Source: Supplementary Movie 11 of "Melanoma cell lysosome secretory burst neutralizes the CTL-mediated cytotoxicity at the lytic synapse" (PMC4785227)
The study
The authors film human melanoma cells meeting human cytotoxic T lymphocytes (CTL) in culture, and study the melanoma cell's late endosomes/lysosomes during the encounter.

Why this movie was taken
It is part of a test of SNAP-23, a SNARE protein known to mediate lysosomal vesicle exocytosis. The targets are D10 metastatic melanoma cells treated with shRNA against SNAP-23 and pulsed with the antigenic peptide the CTL recognise. They express CD107a-GFP, a late endosome/lysosome marker, shown as a pseudo-colour intensity scale. The CTL was preloaded with avidin-sulforhodamine, which labels its lytic granules (red). The coloured signals are overlaid on a greyscale transmitted-light image in a single panel. Spinning-disk confocal, 40x objective, 37 °C. The clock at upper left runs from 00:00 to 17:20, read as min:s; about 53 distinct frames suggest about 20 s per frame. Scale bar 5 µm. Other cells are in view; the frames do not label which cell is the CTL.

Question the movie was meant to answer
How is the CD107a-GFP signal distributed in the SNAP-23-silenced cell during its encounter with a CTL, and does that distribution change over time?

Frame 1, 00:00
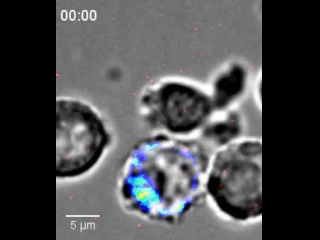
A cytotoxic T cell that recognises peptide-MHC on a melanoma cell forms a synapse and releases perforin and granzymes from its lytic granules. Perforin pores let calcium into the target, and in other cells such calcium entry drives lysosomes to fuse with the plasma membrane, which helps repair it. In resistant melanoma cells, lysosomes exocytosed at the synapse also release cathepsin B, which degrades perforin (reviewed in PMC8984481). SNAP-23 is a plasma-membrane SNARE that pairs with syntaxins and vesicle SNAREs to drive that fusion. Silencing it should impair the fusion step, so the experiment can ask whether late endosomes/lysosomes still gather toward the CTL, and whether they then stay there or disperse.

At the start, the one CD107a-GFP-positive cell, presumably the silenced D10 target, holds its lysosomes in a polarised pool: the strongest signal lies in the cytoplasm on one flank, with a smaller bright patch nearby and thinner, weaker signal around the central region, probably the nucleus. The smaller cell lying against it, with a ruffled protrusion, is a plausible CTL, but avidin-sulforhodamine appears only as scattered specks, with no granule cluster to identify it or show an attack. If that cell is the CTL, the main lysosome pool faces away from it. The target is rounded and intact; its margin is already knobbly with small bumps, so surface roughness is part of its resting state, but it carries no large bleb.

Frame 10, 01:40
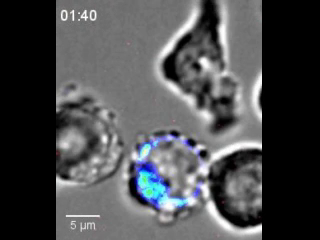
The motile cell touching the target is scanning it rather than settling into a stable synapse. It stretches and presses a blunt end against the melanoma cell at 00:20, loosens that contact by 00:40, probes again near the junction with the neighbouring cell around 01:00, and by 01:40 has drawn back, leaving a clear gap. Such fast reshaping fits actin-driven T-cell crawling. Avidin-sulforhodamine clusters briefly in its narrow neck at 00:20 and 01:00, which strengthens its identification as the CTL. These granules lie away from the target, so they show no sign of polarising for attack, although more than one motile cell may be overlapping here.

The silenced target keeps its main CD107a-GFP pool on the flank away from these contacts. Brief touches have therefore not visibly drawn its lysosomes toward the CTL; the smaller peripheral patches only fluctuate. A small bleb-like bulge persists on its far side, but the unlabelled neighbour also has an active surface, so this is not evidence of perforin damage.

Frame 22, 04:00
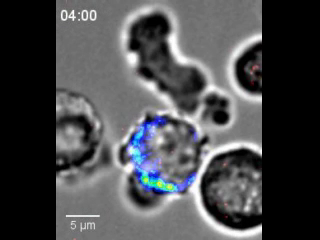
The motile cell returns and touches the melanoma cell again by 04:00, after keeping a gap through most of this interval. It folds and shortens, and its lumpy tip, perhaps a uropod or an attached fragment, swings aside as a blunt lobe reaches the target. No clear avidin-sulforhodamine cluster appears in it now; since it showed one at 00:20 and 01:00, its granules probably lie outside the plane. A round cell entering the field beside it carries several labelled specks by 04:00 and is probably a second CTL.

In the silenced target, the compact CD107a-GFP pool spreads into a crescent from about 02:40. Its brightest spots line up along the border opposite the renewed contact, while weaker signal extends up the flank. This is probably lysosomes repositioning along microtubules or being displaced by cell-shape change; it is not convergence on the contact. A smooth, CD107a-poor bulge on the far flank enlarges by 02:40 and persists, consistent with a bleb. No stable synapse exists yet, and an unsilenced D10 cell in a companion movie also throws out large pale blebs before any CTL touches it, so such blebs can arise without attack.

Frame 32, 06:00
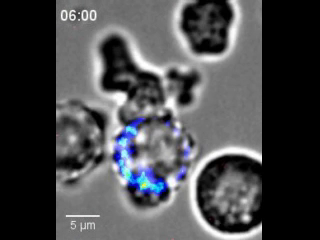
The motile cell finally commits to a broader contact, which may be the start of a synapse. Its touch at 04:00 was only another probe, since a gap reopens by 04:20. It then bends and lowers its flank onto the melanoma cell around 05:20, and by 06:00 a widened, granular front spreads across the target's near edge while the rest of the cell trails behind. This is probably actin-driven spreading after adhesion. No avidin-sulforhodamine cluster lies at the interface, so neither granule polarisation nor release is shown. The round cell with a few labelled specks passes close to the motile cell and its lumpy appendage, then moves off without visibly engaging the target.

The silenced target's lysosomes have not converged on this contact. CD107a-GFP forms a longer, more even crescent with fewer intense spots; its weaker end reaches the contact's edge, but that end was already there at 04:00, and the strongest signal remains on the opposite side, at the base of the persistent bulge. The contact may be too recent for a response.

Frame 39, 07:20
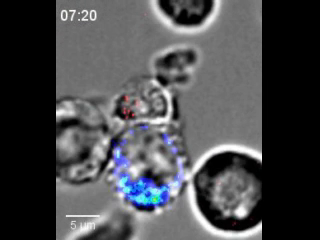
The motile cell, now clearly carrying lytic granules, is turning its contact into a synapse. It broadens across the melanoma cell by 06:20, then draws its trailing lobe into a rounded body by 07:20, the usual change from crawling to a stop on antigen recognition. Avidin-sulforhodamine granules show up in its rear at 06:40, and by 07:00 a cluster lies low on one side, near the target, where several remain at 07:20. In other CTL, dynein carries granules along microtubules toward the polarising centrosome, and they cluster around it within about 2.5 min of contact (PMC4448150). That probably happens here, although the cell's settling into focus may also reveal granules. Release is not shown.

The silenced target's lysosomes end up farther from the synapse as it forms. CD107a-GFP thins along the flank and gathers at the opposite pole, filling much of the former bulge: the quarter of the cell facing the CTL falls from about 12% of the signal at 06:00 to 4% at 07:20, while the opposite quarter rises from under half to two thirds. The lysosomes may have moved along the cortex, or the whole cell may have turned under the spreading CTL. No perforin damage is evident, so lysosomes may not yet have been triggered.

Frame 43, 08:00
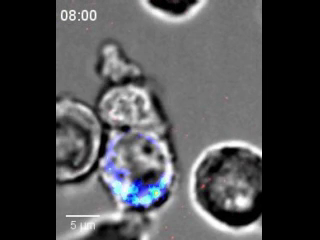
The CTL holds its synapse for another 40 s. Its rounded body stays seated on the melanoma cell, and by 08:00 its base spreads a thin skirt further along the target's upper border, probably actin-driven spreading that enlarges the contact. The lumpy appendage swings across the CTL's back but stays attached, which fits a uropod or tethered fragment. Avidin-sulforhodamine fades from a distinct cluster to a few faint granules, still low and on the same side at 08:00. This could reflect secretion, but the CTL's contrast also shifts as focus changes, so release is not established.

The silenced target still does not send its lysosomes to the synapse. The main CD107a-GFP pool stays at the opposite pole, its brightest spot only shuffling locally, and weak signal lines a narrow rim around the probable nucleus. That nucleus seems to lie against the contact, leaving little cytoplasm there for lysosomes. No new blebbing or swelling signals perforin damage, so the trigger for lysosome recruitment may still be missing.

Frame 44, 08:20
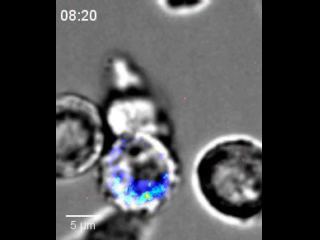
The CTL stays docked, and the melanoma cell shows no clear surface reaction yet. Small bumps stand out on the target's sides and base at 08:20, but its margin has carried such knobs since the start, before any stable contact. The CTL turns uniformly bright in the same frame, so a focus shift probably makes them more conspicuous. Early blebbing, as perforin lets in calcium and the cortex detaches, remains possible but is not shown. The CTL's body looks more compact and sits on a narrower stretch of the target. Its last avidin-sulforhodamine granules are no longer visible, which fits secretion but equally granules leaving the focal plane.

The silenced target still keeps its lysosomes away from the synapse. The densest CD107a-GFP remains in a crescent at the opposite pole, with its brightest spot only slightly displaced. A weak patch touches one edge of the contact, but similar signal already lined that border, so it is not recruitment. With no clear sign of a hit, the lysosomes may not have been triggered.

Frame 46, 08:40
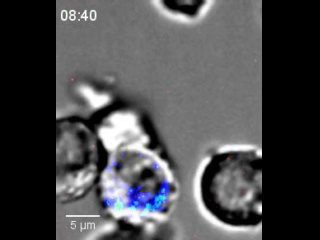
The CTL stays docked while pivoting on the melanoma cell. Its body tilts toward the neighbouring cell, carrying the lumpy appendage around with it, while its base moulds to the target's curved border. This probably reflects continuing actin remodelling within a maintained synapse. No avidin-sulforhodamine granules are visible in the CTL, so the frame adds no evidence of secretion.

The target's surface does not build up any blebs: its side facing the neighbour looks smooth, and only a small bulge on its opposite lower flank and an uneven base remain. The neighbours' outlines also change, so a focus shift may explain much of this. Sustained perforin-induced blebbing is not shown.

The silenced target's CD107a-GFP still fills the pole opposite the synapse, but its single brightest spot has given way to weaker peaks on both sides of the base, and the visible signal falls by roughly a fifth in 20 s. That is probably a changed optical section, perhaps with some local lysosome movement. A few faint puncta beneath the contact are too sparse to count as recruitment.

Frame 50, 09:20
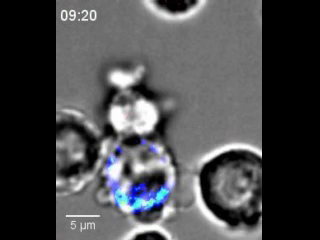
The melanoma cell now forms large, distinct blebs, a change that would fit a perforin hit about three minutes after the CTL settled. By 09:00 a round bleb stands off its lower flank and another lifts from the side. By 09:20 a broad, pale balloon, probably the target's own, spans the gap to the neighbouring cell, with further bulges at the base and opposite flank. Perforin-driven calcium entry could weaken the cortex's hold on the membrane and let pressure inflate it. However, an unsilenced D10 cell in a companion movie balloons in the same way before any CTL touches it, and nothing here reports pores or calcium, so the cause is inferred from timing alone. The CTL swings upright and rounds up over a narrower contact, with only faint avidin-sulforhodamine near its middle, so secretion itself remains unseen.

The silenced target's densest CD107a-GFP stays in a crescent opposite the synapse, and the blebs contain almost none. Weak puncta along the flanks reach the contact's edges, slightly more than at 08:40. This could be a few lysosomes moving forward, but there is no convergence within about 20–40 s of clear blebbing.

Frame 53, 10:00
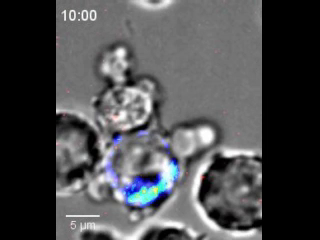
The melanoma cell's blebbing becomes vigorous, which is consistent with a lytic hit but does not prove one. A round bleb rises beside the synapse by 09:40 and is a two-lobed protrusion by 10:00, while blebs on the opposite lower flank and base change shape. The pale balloon is no longer evident at 10:00, through retraction, rupture or a focus shift. The CTL stays docked, and avidin-sulforhodamine granules reappear low in its body, near the target. Their earlier disappearance was therefore at least partly movement out of focus, not full discharge.

In the silenced target, a CD107a-GFP patch brightens under one side of the contact at 09:40 but shrinks to weak traces by 10:00. The quarter of the cell facing the CTL holds only about 6% of the signal at that peak, so any lysosome arrival there is brief and small. Meanwhile the main pool climbs the bleb-bearing flank and dims at its other end. Lysosomes may be moving along the cortex, or the blebbing cell may be rotating or shifting its contents. The bulk still lies opposite the synapse, with no sustained recruitment about a minute into clear blebbing.

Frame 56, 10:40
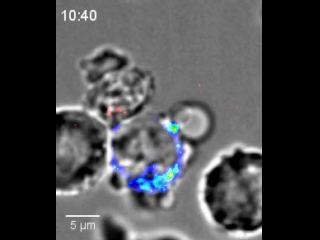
The CTL now shows its clearest granule polarisation. A strong avidin-sulforhodamine cluster fills its lower body at 10:20, and by 10:40 the remaining granules sit in a narrow band at its base, close to the target and the touching neighbour. This suggests the docked cell is poised for, or still engaged in, secretion, although release cannot be read from a cluster that also changes with focus.

The silenced target's lysosomes are now partly redistributing. CD107a-GFP extends up the bleb-bearing flank at 10:20, then that flank thins and a bright patch appears at its upper end by 10:40, against the neck of a large round bleb. This supports lysosomes travelling along the flank, probably on microtubules, though cytoplasmic flow or cell rotation could also carry them there. The patch lies to the side of the granule-facing contact, where signal remains weak, and could reflect attraction to damaged membrane. Most lysosomes remain opposite the synapse, so this is local accumulation whose persistence is still untested.

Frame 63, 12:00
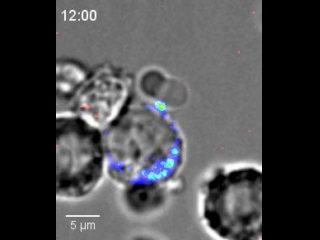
The silenced melanoma cell now keeps a distinct lysosome cluster at one site, but it still does not send its main pool to the synapse. The CD107a-GFP patch at the neck of the large bleb persists through 12:00 with about 15–20% of the cell's signal, so the local accumulation is real and lasts over a minute. Patch and neck shift together toward the target's top, suggesting that lysosomes are held at the bleb base or carried with it. Whether they fuse there cannot be seen. The bulk remains opposite the CTL, breaking into separate bright clusters and spreading slightly up the flank. It also dims: total CD107a-GFP falls by more than a quarter from 10:40 to 12:00 while the patch holds its brightness, through lysosomes leaving the section, fusion or bleaching.

Blebbing has become more selective: small flank bulges disappear, probably retracted by a recovering cortex, while the base bleb remains and the large one appears two-lobed at 12:00.

The CTL slides toward the neighbouring cell and wedges between it and the target. Its remaining avidin-sulforhodamine granules lie on the neighbour-facing side from 11:20, perhaps repolarising toward that cell; their decline after 11:00 could reflect secretion or focus.

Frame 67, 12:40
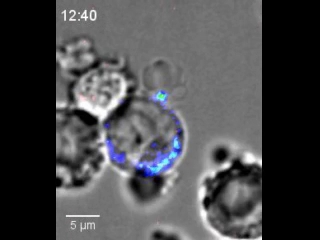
The silenced melanoma cell still does not converge its lysosomes on the CTL. The main CD107a-GFP pool stays opposite the synapse, its separate clusters merging into a thinner band along the cortex. The smaller pool lengthens along the border with the neighbouring cell, but only isolated weak spots reach the CTL's edge, where the facing quarter of the cell holds under 1% of the signal. The patch at the large bleb's neck drops from about a fifth of the signal to a twentieth at 12:20 and is back to a fifth at 12:40. That reversal fits lysosomes moving in and out of focus better than loss by fusion, and suggests they stay held there.

The large bleb goes from two lobes to one dense oval with a small companion, then turns pale by 12:40, through dilution of its contents or a focus change. An unlabelled cell with no visible CTL contact now also extends a round bulge, so blebbing in this culture is not by itself evidence of a lytic hit.

The CTL rounds up but stays wedged in place, its fainter avidin-sulforhodamine granules still on the neighbour-facing side.

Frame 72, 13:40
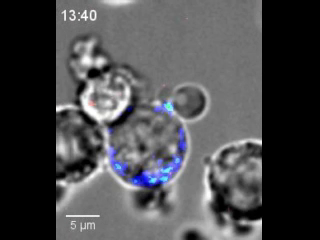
The silenced melanoma cell keeps blebs at one site without sending its main lysosome pool to the CTL. At the top, the small companion bleb already spans about 5 µm by 13:00, as a very pale disc, and then keeps its size, becoming sharply outlined by 13:40. The older bleb beside it shows only as a faint outline, perhaps out of focus. The companion may have inflated within 20 s at a weak point in the cortex, but two overlapping blebs were already present at 12:00, so focus may only have revealed it. The base bleb turns from a smooth dark ball into an irregular clump, perhaps as it retracts or breaks up.

The CD107a-GFP patch stays at the shared neck, with about a sixth of the signal at 13:40, which supports lysosomes being held at that site rather than carried inside a bleb. The main pool still lines the opposite pole as several separate clusters, but has faded: total signal is now about 60% of its 10:40 level, and the most intense spots are gone. This could be lysosome loss, bleaching or a plane that misses the densest part of the pool. Only an isolated weak spot marks the CTL contact, as at 12:40.

The CTL stays wedged in place. Its avidin-sulforhodamine reappears as a compact spot on the neighbour-facing side, so it still retains granules.

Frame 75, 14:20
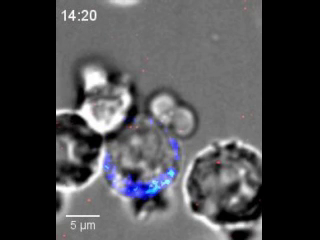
The silenced melanoma cell loses its lysosome accumulation at the bleb neck, leaving CD107a-GFP even more confined to the pole opposite the CTL. The neck patch falls from about a sixth of the signal at 13:40 to 3% at 14:00 and a few faint puncta by 14:20. The lysosomes may have dispersed or fused, but the blebs' inverted contrast shows that focus changed, and this patch has dimmed and returned before. The main pool keeps the lower intensity it had reached by 13:40 and merges into a more continuous band. Weak spots along the CTL contact are slightly more numerous at 14:00 but do not build up.

Two similar blebs now sit side by side at the target's top, which fits the older one having only been out of focus.

The CTL tapers into a wedge between target and neighbour and draws its appendage closer. Its avidin-sulforhodamine spot disappears, leaving only a faint trace. Specks inside the target at 14:20 resemble others scattered across the field, so they do not show granule transfer.

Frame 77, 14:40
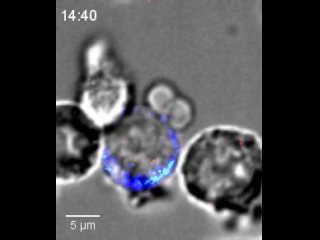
The silenced melanoma cell still holds its lysosomes opposite the CTL, more than five minutes after clear blebbing began. The CD107a-GFP crescent stays in place and only redistributes within itself: its strongest signal stretches along the lower flank on the bleb-bearing side, and brighter clusters appear along the border with the neighbouring cell. These are probably short-range lysosome movements, or a slightly different optical section. The bleb-neck accumulation has not recovered: only a faint spot with about 2% of the signal marks it, against a sixth at 13:40, so most of those lysosomes have dispersed, fused or left the plane. Weak puncta at the CTL's edge do not increase.

The paired blebs keep their size, so they are neither inflating nor being retracted quickly, while the clump at the base flattens against the cell.

The CTL stays wedged between target and neighbour as its appendage straightens away from them. It shows no clear avidin-sulforhodamine granules. The specks inside the target have changed position, which further argues against granule transfer.

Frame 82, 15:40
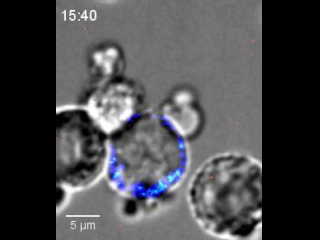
The silenced melanoma cell spreads its lysosomes a little further around its periphery, but does not gather them at the CTL. The CD107a-GFP crescent thins into a cortical rim: from 15:20 signal climbs the border with the neighbouring cell in discrete clusters, and by 15:40 it also lines the opposite flank up to the bleb neck. Because both arms lengthen, this looks more like dispersal along the cortex than directed traffic, although a slightly different optical section could contribute. The spot at the CTL's edge persists and becomes a short, weak patch by 15:40. It may be a few arriving lysosomes, but the strongest signal is still opposite.

The paired blebs become unequal, one shrinking by 15:20 as the other stays large, and the clump at the base resolves into a round bulge. The cortex is therefore still remodelling, while the cell body shows no clear swelling or collapse.

The CTL stays wedged in place and rounds up, its appendage drawn into a knob on a narrow neck, with no visible avidin-sulforhodamine cluster.

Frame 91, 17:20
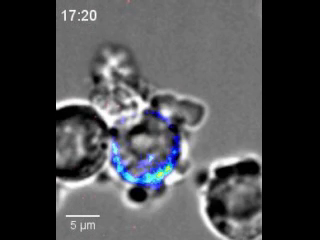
The silenced melanoma cell ends the movie with its lysosomes still concentrated opposite the CTL. From 16:40 the CD107a-GFP crescent brightens to new peaks on its bleb-bearing side and becomes more continuous by 17:20, while weaker signal appears inward of it. Total signal rises from about 60% to nearly all of its 10:00 level, so the earlier fading was mainly a matter of optical section, not bulk loss of lysosomes by fusion, or bleaching. Only a few faint puncta mark the CTL contact at 17:20, with 1–2% of the signal in the facing quarter of the cell, about eight minutes after clear blebbing.

The CD107a-GFP outline narrows by roughly a tenth, from 11 to 10 µm, its interior turns coarser and new bulges appear on its flank. That width only returns to its earlier range as focus shifts, so apoptotic shrinkage is not shown. The upper blebs flatten into a lobed mass as the base bleb persists.

The CTL stays docked as its appendage broadens. Faint avidin-sulforhodamine granules return low in its body, so it is not fully degranulated. In the companion control-shRNA movie, the target builds CD107a-GFP patches directly under the CTL's granules within about six minutes of contact, and the CTL-facing quarter then often holds 40–60% of the signal. The silenced cell shows nothing comparable, although two single cells cannot settle the cause.

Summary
A CTL that recognises peptide-MHC forms a synapse and releases perforin and granzymes. Perforin lets calcium into the target, and in other cells this drives lysosome exocytosis and membrane repair. In resistant melanoma cells, lysosomes exocytosed at the synapse also release cathepsin B, which degrades perforin (reviewed in PMC8984481). SNAP-23 silencing should impair the fusion step.

Until about 05:20 the motile CTL only probed the melanoma cell. It spread over it by 06:00 and rounded up into a stable synapse by 07:20, with avidin-sulforhodamine granules near the contact. The target's margin was knobbly from the start; large blebs appeared by 09:00–09:20, perhaps after a perforin hit, though neither release nor pores were seen, and an unsilenced D10 cell in a companion movie blebs before any CTL contact. Blebs persisted to the end, but the target neither detached nor visibly collapsed.

The silenced cell's lysosomes lay on one flank at 00:00 and mainly opposite the synapse from 07:20 onward. They shuffled within this crescent, spread along the cortex, and formed one local cluster at a bleb neck (10:40–13:40) with about a sixth of the signal. Total CD107a-GFP halved between 10:00 and 14:20 and recovered by 17:20, so that dip was mainly a change of optical section. The CTL stayed docked but wedged against a neighbouring cell and kept some granules.

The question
For this cell the distribution is clear: CD107a-GFP stays polarised away from the CTL. From 06:40 the quarter of the cell facing the CTL never holds more than about 6% of the signal, while the opposite quarter usually holds half to three quarters. The distribution does change over time: as the synapse forms the pool shifts from the flank to the opposite pole, and later there is a brief patch beside the contact at 09:40, the bleb-neck cluster, and lengthening cortical arms around 15:40. No sustained pool forms at the synapse. In the companion control-shRNA movie, by contrast, CD107a-GFP patches build under the CTL's granules about six minutes after contact, and the facing quarter then often holds 40–60%. This difference is what a need for SNAP-23 would predict, but several limits remain. Each movie shows one target in one optical section with shifting focus. In another companion movie an unsilenced target took roughly 14 minutes of contact before its pool moved to the CTL side, longer than the roughly 11 minutes watched here. Fusion is not visible in any of them, and why a fusion SNARE should alter lysosome positioning, rather than only release, is not explained.

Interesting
First, lysosomes cluster at the neck of a large bleb rather than under the CTL. They may be drawn to damaged membrane or trapped by rebuilding cortex. The cluster is clear, its cause uncertain. Imaging calcium, F-actin and CD107a-GFP together, with laser wounding as a comparison, would separate these.

Second, the probable nucleus lies against the synapse while the lysosomes fill the opposite pole, before clear blebbing begins. Cell geometry, not only fusion machinery, might limit lysosome delivery. The unsilenced target also began with its pool away from the CTL and later moved it, so such geometry need not be permanent. I am moderately sure of the arrangement and unsure of its effect. Labelling the nucleus and centrosome and comparing many contacts, with and without SNAP-23, would test it.

Third, the CTL wedges toward a neighbouring cell and its granules face that side from 11:20 to 13:40, while still touching its blebbing target. It may be preparing to engage a second cell. This is tentative, because granules moved in and out of focus. Volumetric imaging of granules and centrosome, with antigen-negative neighbours, would test it.

